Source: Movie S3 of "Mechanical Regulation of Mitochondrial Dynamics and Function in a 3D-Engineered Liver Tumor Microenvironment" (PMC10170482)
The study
The authors grow two human liver tumor cell lines, HepG2 and Alexander, in soft porous 3D collagen scaffolds or as standard monolayers, and compare their shape, proliferation, mitochondria and metabolism. They also test cell survival under 649 nm high-fluence, low-power laser light.

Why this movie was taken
It is the untreated control (no laser) for the laser irradiation test, in which treated cells are irradiated for 90 min. HepG2 cells were grown in a collagen scaffold for 7 days, then loaded with calcein-AM (green, retained in live cells), ethidium homodimer EthD-1 (red, binds nuclei of damaged or dead cells) and Hoechst 33342 (blue, nuclei). Single panel: a 3D confocal reconstruction over time, made in Icy; the white lines outline a box around the volume. 10 frames; frame interval and scale are not given.

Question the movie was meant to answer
How do the live and dead cell signals in the scaffold behave over time without laser irradiation?

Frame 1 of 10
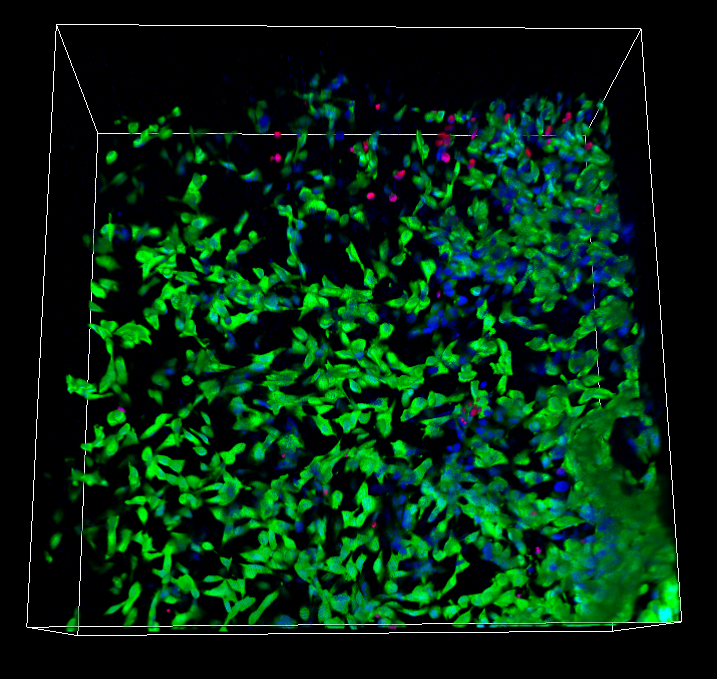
The liver tumor cells, HepG2 if the movie is correctly assigned, have populated a porous collagen scaffold for a week, and nearly all those with a clear signal are alive. In each live cell, esterases cleave calcein-AM into a charged dye that an intact plasma membrane retains, so calcein reports both enzyme activity and membrane integrity. EthD-1 is normally kept out, and it binds DNA only once the membrane is breached; Hoechst enters live and dead cells alike.

The cells are spread, polygonal or spindle-shaped, with tapered ends, which suggests they are adhering to and pulling on collagen. HepG2 cells on plastic usually pack into compact islands, so matrix contact probably favours this shape. Dark gaps between them are probably pores or unlabelled collagen, while along one side the cells crowd into an almost continuous mass.

EthD-1-positive nuclei are few, small and rounded, scattered singly but more frequent toward the far edge of the volume. These cells were already dead at the start, perhaps from culture turnover or handling. Some nuclei carry Hoechst with little calcein and no EthD-1; weak calcein loading or depth could explain this, so they cannot be called dead. Without laser light, the coming frames test whether this baseline holds through dye exposure and repeated imaging.

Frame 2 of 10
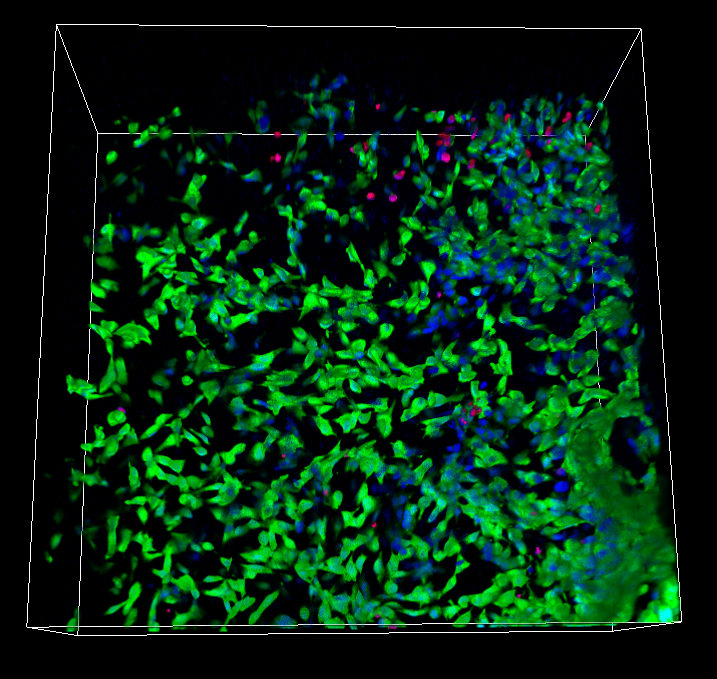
The live cells stay sealed and in place, but they may already be starting to draw in. Calcein covers about 3% less of the field, and the loss is mainly at thin margins and processes while cell bodies stay as bright as before. That pattern fits slight retraction better than uniform bleaching or leakage, although dim, thin edges could also drop below visibility first. One step this small is suggestive only. No cell blebs or detaches, and tapered outlines persist. Migration or division would need a longer interval to show, or is slow in this matrix; the unknown frame spacing prevents a choice.

The EthD-1-positive nuclei are the same ones as before, with no clear new death. A few look slightly stronger, which could mean EthD-1 is still diffusing through the collagen and binding exposed DNA, but the difference is close to frame-to-frame variation. Nuclei showing Hoechst with little calcein remain EthD-1-negative. That fits intact cells with weak calcein signal, although poor dye penetration could also hide damage. So far, dye exposure and one more round of imaging cause no detectable loss of viability.

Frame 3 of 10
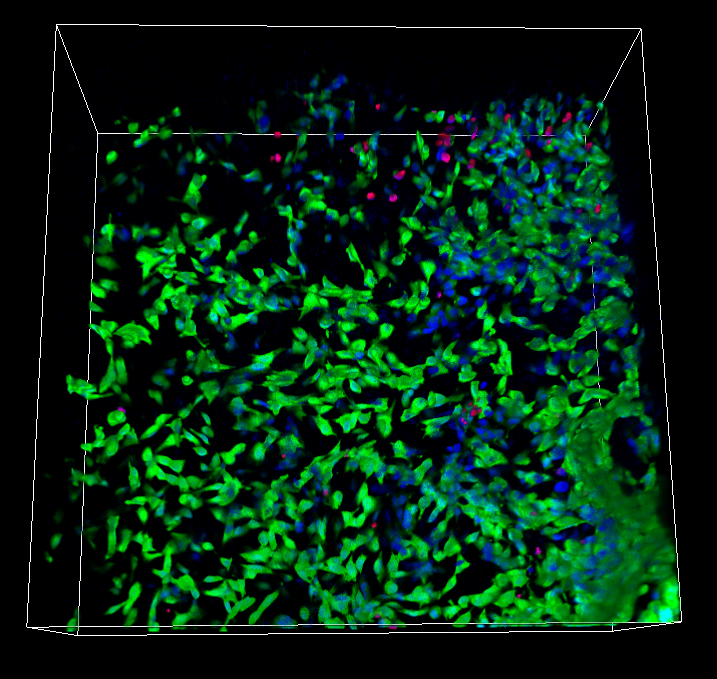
The cells keep their places and their calcein, but their spread area shrinks again. Calcein now covers about 6% less of the field than at the start, while cell bodies remain equally bright. A second step in the same direction makes a real, slow retraction of thin margins more likely than flicker, perhaps from weaker adhesion or stronger cortical tension. HepG2 cells express MRP2 (PMC3521711), and MRP1 and MRP2 can export calcein (PMC2374556), but the steady signal in cell bodies suggests export, leakage and photobleaching are still minor there. No live cell blebs.

Hoechst is slightly clearer in many calcein-positive cells, fitting continued entry of this permeant dye or thinner calcein above the nuclei.

Some EthD-1 spots that were already present strengthen a little, while others, including the cluster among the spread cells, do not. This favours dye binding to exposed DNA in some dead cells over a general change in detection. Many spots among the spread cells are much smaller than neighbouring Hoechst-stained nuclei, so they are probably condensed or fragmented chromatin from earlier deaths, perhaps by apoptosis; the dyes alone cannot identify the route. Live cells beside them show no sign of death spreading locally.

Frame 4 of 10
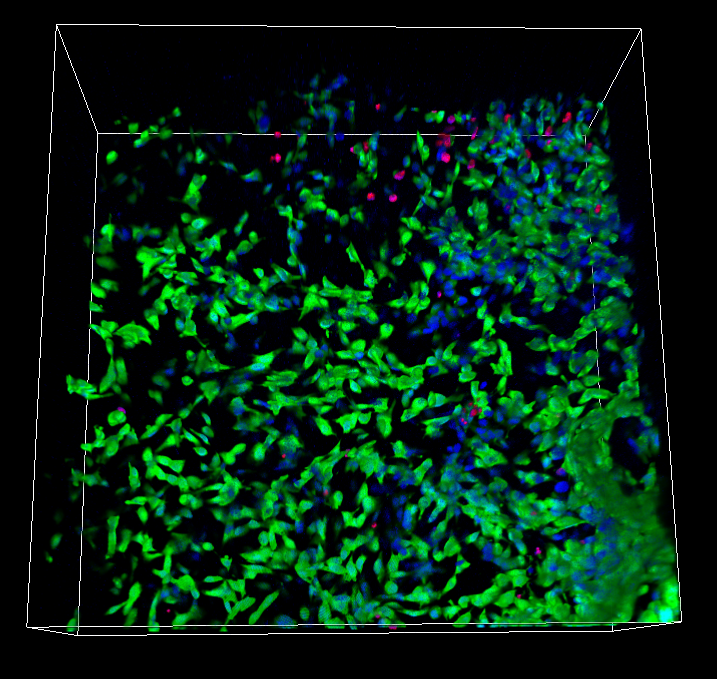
The first definite bleb appears. A small, pointed cell standing in a gap of the spread population pushes out a smooth, round bud filled with calcein, absent one frame earlier. Blebs form where the membrane lifts off the actin cortex and cytoplasm is pressed in; calcein inside it and the absence of EthD-1 mean the membrane is probably still sealed. A cell at the sparse edge may carry a smaller nub. In other cells blebs normally retract within a minute or two (PMC4632591), so a single bud could be ordinary cortical activity.

Elsewhere the cells keep their calcein but continue to draw in, and calcein covers about 9% less of the field than at the start. Cell bodies have hardly dimmed, which still favours retraction over bleaching. Hoechst again stands out more in calcein-positive cells, through dye uptake, less overlying calcein, or both.

Some EthD-1 spots are again slightly stronger and others unchanged. This mixture fits slow binding of dye to DNA that was already exposed, with further leakiness in some dying cells also possible. The bleb-bearing cell takes up none.

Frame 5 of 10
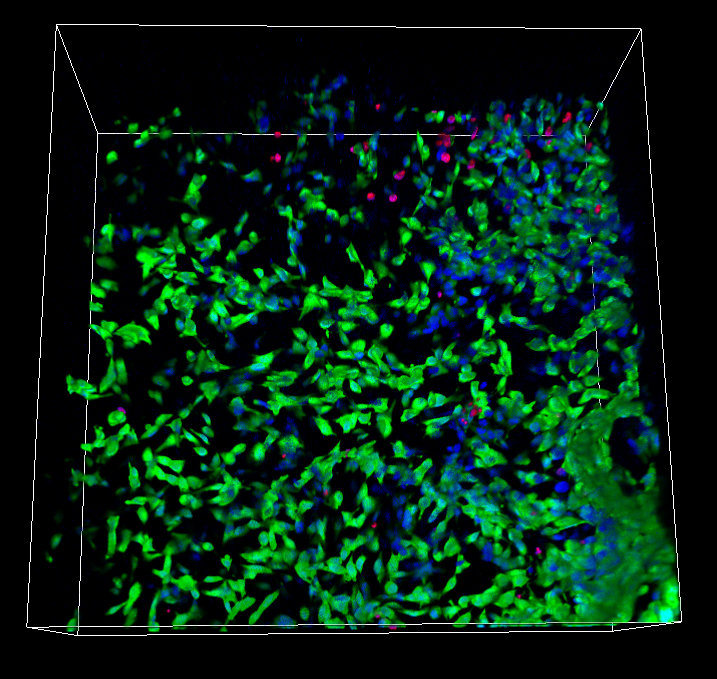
Blebbing is now seen in several separate cells. The first bud has enlarged, and roughly ten small, round, calcein-filled buds stand where there was no calcein at the start, including at the margin of a cell cluster in the middle of the spread population and on a spindle cell at the sparse edge. Onset in scattered cells within one interval is hard to explain by one cell's contractility and suggests a shared stress, perhaps light exposure with the dyes loaded; that is a guess. None of the blebbing cells shows EthD-1, so their membranes still appear sealed.

The wider population keeps drawing in: calcein covers about 12% less of the field than at the start, and cell bodies now begin to dim very slightly. Hoechst is clearer again in calcein-positive cells. It also rises, much less, in nuclei with no calcein over them, so dye uptake contributes but thinner calcein probably accounts for most of the unmasking.

The EthD-1 cluster among the spread cells is unchanged. A few faint spots elsewhere continue to strengthen, so EthD-1 has not levelled off across the culture.

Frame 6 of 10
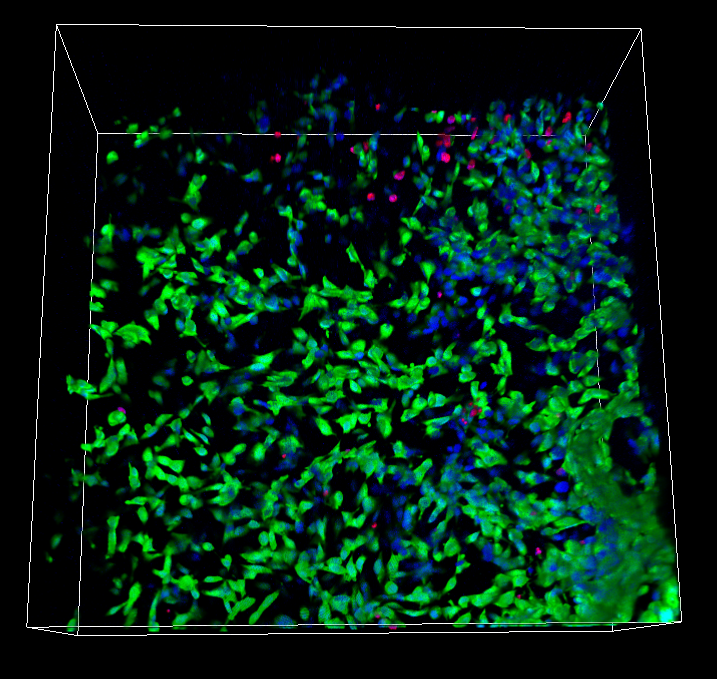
Blebbing increases through this interval. Some two dozen new round, calcein-filled buds are now visible across the spread population, more than double the number one frame earlier. The first bleb has broadened into a dome that merges with its cell, so the membrane there keeps expanding. Buds that enlarge without obvious retraction fit cortex that is failing to reform and pull them back, though the frame spacing could hide cycles. The blebbing cells still hold calcein and show no EthD-1, so there is no sign yet of membrane failure in them.

Cells continue to draw in, and calcein covers about 14% less of the field than at the start. Hoechst stands out more in calcein-positive cells, as before.

Most EthD-1 spots hold their place and strength, but a faint nucleus at the far edge, nearly unlabelled at the start, and another inside a cell group beside the dense mass have each gained a little EthD-1 in successive frames while the calcein over them fell. Gain and loss together suggest slow membrane failure in one or two cells, more than delayed dye reaching cells long dead. Detectable death otherwise remains confined to the earlier positive nuclei.

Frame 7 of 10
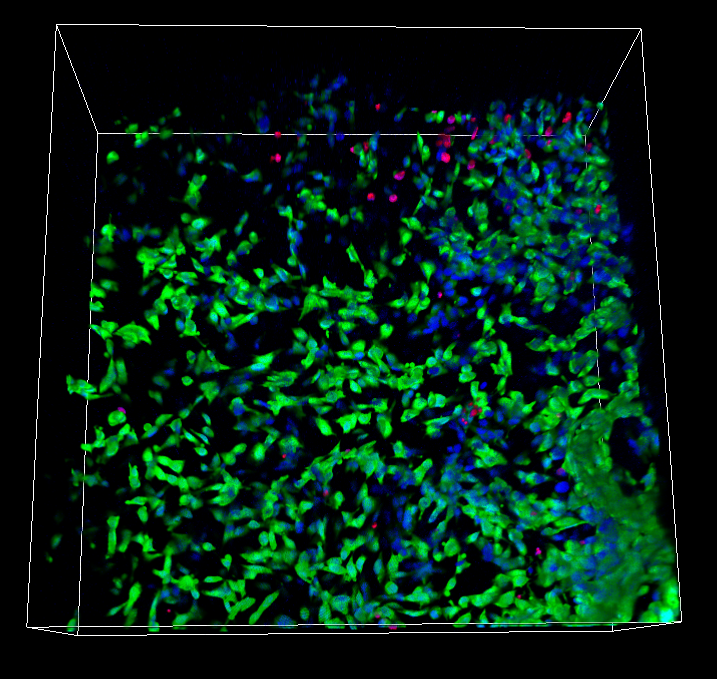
Blebbing keeps spreading while most membranes stay sealed. About fifty round, calcein-filled buds now stand among the spread cells, roughly twice as many as in the last frame. At the cell cluster in the middle of the population, a second bud stands beside the first, and nearby buds are larger. On one small neighbouring cell a bud has shrunk instead, so at least some blebs retract or are pinched off, and turnover is taking place within the general increase. Calcein inside the buds and the absence of EthD-1 mean this could still be reversible, or it could be early apoptosis or photostress; in apoptosis, caspase-cleaved ROCK1 drives this kind of contraction and blebbing (PMC8087448), but no caspase reporter is present here.

In the crowded region at the far edge, a nucleus that was nearly unlabelled at the start is now clearly EthD-1-positive, while the little calcein over it has fallen by about a third. This is probably a late membrane failure. Most other EthD-1 spots hold steady.

Hoechst is again slightly clearer in calcein-positive cells. Their bodies are now a few percent dimmer than at the start, so mild bleaching, leakage or export joins retraction as a cause.

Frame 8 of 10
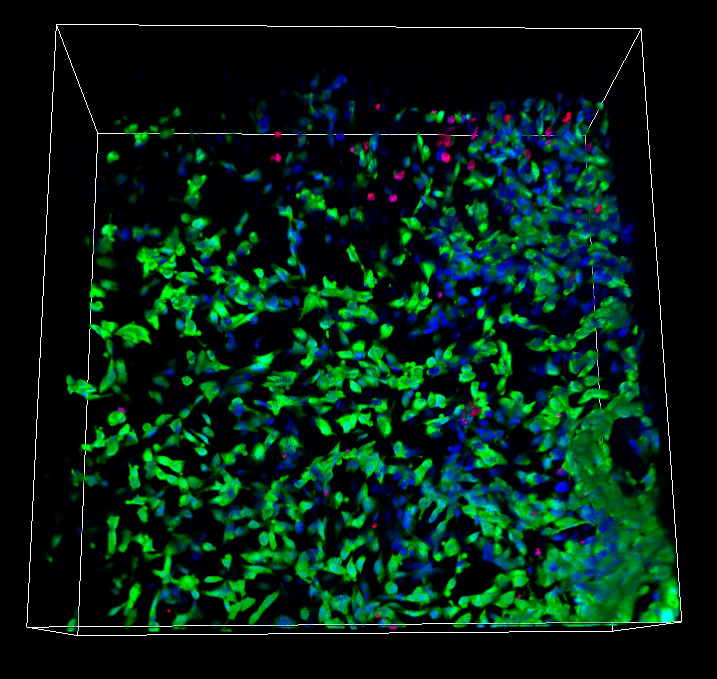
The culture now shows widespread blebbing, with some eighty to ninety round, calcein-filled buds in scattered cells. Those at the cluster margin in the middle of the population persist and enlarge, and the small neighbouring cell whose bud had shrunk has inflated a larger one. Individual blebs in other cells retract within a minute or two (PMC4632591), so growth across frames means either unusually long-lived blebs or repeated ones at the same sites; the frame interval is unknown. Onset across many separate cells favours a shared, cumulative stress over local contractility. The blebbing cells remain EthD-1-negative, so membrane failure is not yet apparent in them.

A small, isolated calcein-filled body near the dense mass abruptly loses its calcein and takes up a trace of EthD-1. It is far smaller than a cell and shows no clear Hoechst, so it is probably a cell fragment whose membrane has just failed. The late EthD-1-positive nucleus at the far edge also brightens further, supporting a real membrane failure there.

Most cells keep a tapered shape and calcein, although calcein covers nearly a fifth less of the field than at the start.

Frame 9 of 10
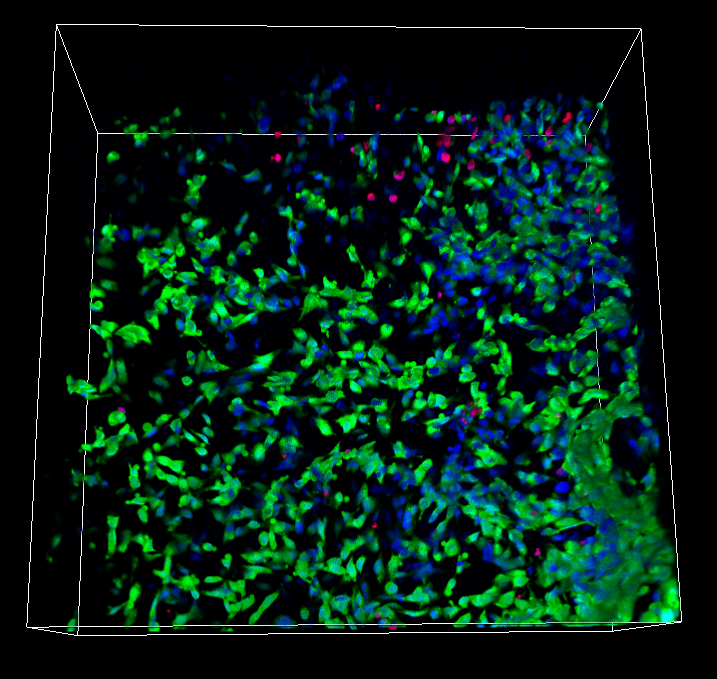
Blebbing persists and its first consequences for viability may be appearing. Two neighbouring bleb-forming cells in the middle of the spread population lose half or more of their calcein in this single interval, while adjacent cells keep theirs. Beside one, a small round bleb, now apparently detached, stays filled. Loss this abrupt and restricted to single cells cannot be bleaching and is unlikely to be gradual export; it fits membrane leakage in the cell body, with the pinched-off bleb still sealed. Their nuclei show no EthD-1. Calcein is smaller than EthD-1 and needs only to escape, so its loss may register damage before EthD-1 visibly labels DNA.

Elsewhere about a hundred smooth, round buds are visible, and those on the middle cluster and near the sparse edge are larger and better defined. Membrane is probably detaching from the actin cortex faster than new cortex can pull it back. Light exposure with the dyes loaded, or drifting temperature, pH or oxygen, could be the shared stress; early apoptosis remains possible.

The small body near the dense mass now has clearer EthD-1, confirming that its membrane failed. Most cells still keep calcein and remain sealed, so the unirradiated control is stable neither in morphology nor quite in viability.

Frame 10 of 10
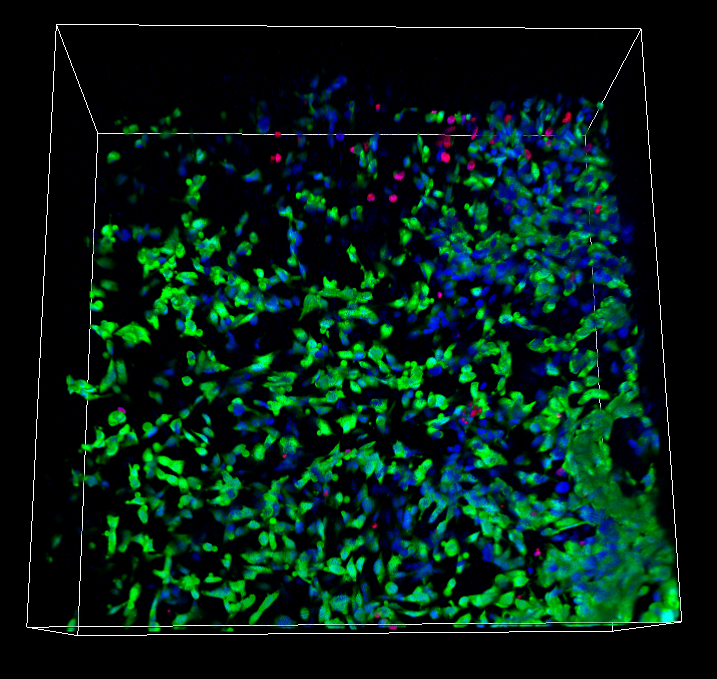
Blebbing spreads further and more cells lose calcein. About 150 smooth, round buds are now visible, many nearly spherical and some joined only at a narrow base. Most keep calcein, so they are still sealed. But the two cells that dimmed in the last interval fall almost to background, and about four more, in the middle of the spread population and toward the sparse side, lose a large part of their calcein at once while neighbours stay bright. Their nuclei remain free of EthD-1. Selective, sudden loss indicates membrane leakage or collapse in single cells, with EthD-1 perhaps lagging; rapid export is less likely.

Total EthD-1 is about 15% above the first frame. Most of it still marks the same nuclei, but the late-labelled nucleus at the far edge is now plain, and the small body near the dense mass, calcein-filled until frame 7, is bright with EthD-1. That body shows directly that at least one late membrane failure occurred.

Over the whole movie most cells stay viable without laser light, but they retract, bleb from frame 4 onward and, at the end, begin to lose calcein one by one. The control cannot show whether the rest would recover.

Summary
Liver tumor cells, presumably HepG2, live spread through a collagen scaffold. Live cells convert calcein-AM to calcein and hold it behind a sealed membrane. EthD-1 binds DNA only where the membrane has failed, while Hoechst enters all cells. In frame 1 most cells with a clear signal are calcein-positive and spread or spindle-shaped, with about forty EthD-1 spots, mostly toward the far edge. From the first interval the cells draw in steadily: individual cell areas fall by about 16% by frame 10 and calcein covers 24% less of the field, while cell bodies dim only slightly, mostly after frame 4. Hoechst becomes clearer as calcein thins, with some added dye uptake. The first definite bleb appears in frame 4, several cells bleb in frame 5, and the number of buds climbs to roughly 50 in frame 7 and 150 in frame 10. Blebbing cells hold calcein until frame 8; then two lose it abruptly in frame 9 and about four more cells, not all clearly blebbing, lose much of it in frame 10, without EthD-1. Late EthD-1 gains are few but real, including a fragment that switches from calcein to EthD-1 between frames 7 and 10.

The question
The movie answers this largely. Without laser light, EthD-1 rises only about 15% in total, almost all in nuclei already positive, with a few late additions. Calcein is less stable: it is retained by most cells, but its area falls at every step and single cells lose it at the end. Low detectable death is therefore clear, but unchanged health is not. In the presumed irradiated counterpart, calcein covers about a third of its starting area by frame 4 and is nearly gone by frame 6, and EthD-1 rises about 26-fold by frame 10, so the laser effect is far larger than this drift, if frame intervals match. There too calcein disappears well before EthD-1 labels most nuclei, so a cell without EthD-1 is not proven intact. The missing frame interval prevents rates or a match to 90 min, and dye penetration limits deep readings.

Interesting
First, retraction precedes blebbing, and both begin without EthD-1 entry. This could mean weakened adhesion and high cortical contractility from phototoxicity or poor incubation, or early apoptosis, in which caspase-cleaved ROCK1 drives contraction and blebbing (PMC8087448). Hoechst excitation overlaps UV-A and may be phototoxic (PMC11468280). I am sure of the shape change, unsure of its cause. Compare cells imaged only at the start and end, control temperature and pH, and add a caspase-3 reporter or a ROCK inhibitor.

Second, single cells, some of them blebbing, lose calcein abruptly in the last two intervals while their nuclei exclude EthD-1 and their neighbours stay bright. Fairly sure; bleaching cannot be so selective. Calcein may leak through lesions before EthD-1 labels DNA visibly. Film longer, to see whether these nuclei later take up EthD-1, and add a small permeability dye. The slow, general dimming is separate and could include bleaching or MRP-type export; vary light dose and add an MRP inhibitor.

Third, early dead nuclei gather near the far edge, while many calcein-poor, EthD-1-negative nuclei lie in and beside the crowded region. Local differences in oxygen, nutrients, esterase activity or dye access could explain this. The pattern is clear, its cause very uncertain. Section the scaffold, stain for hypoxia and cleaved caspase-3, and restain after permeabilizing to test EthD-1 access.

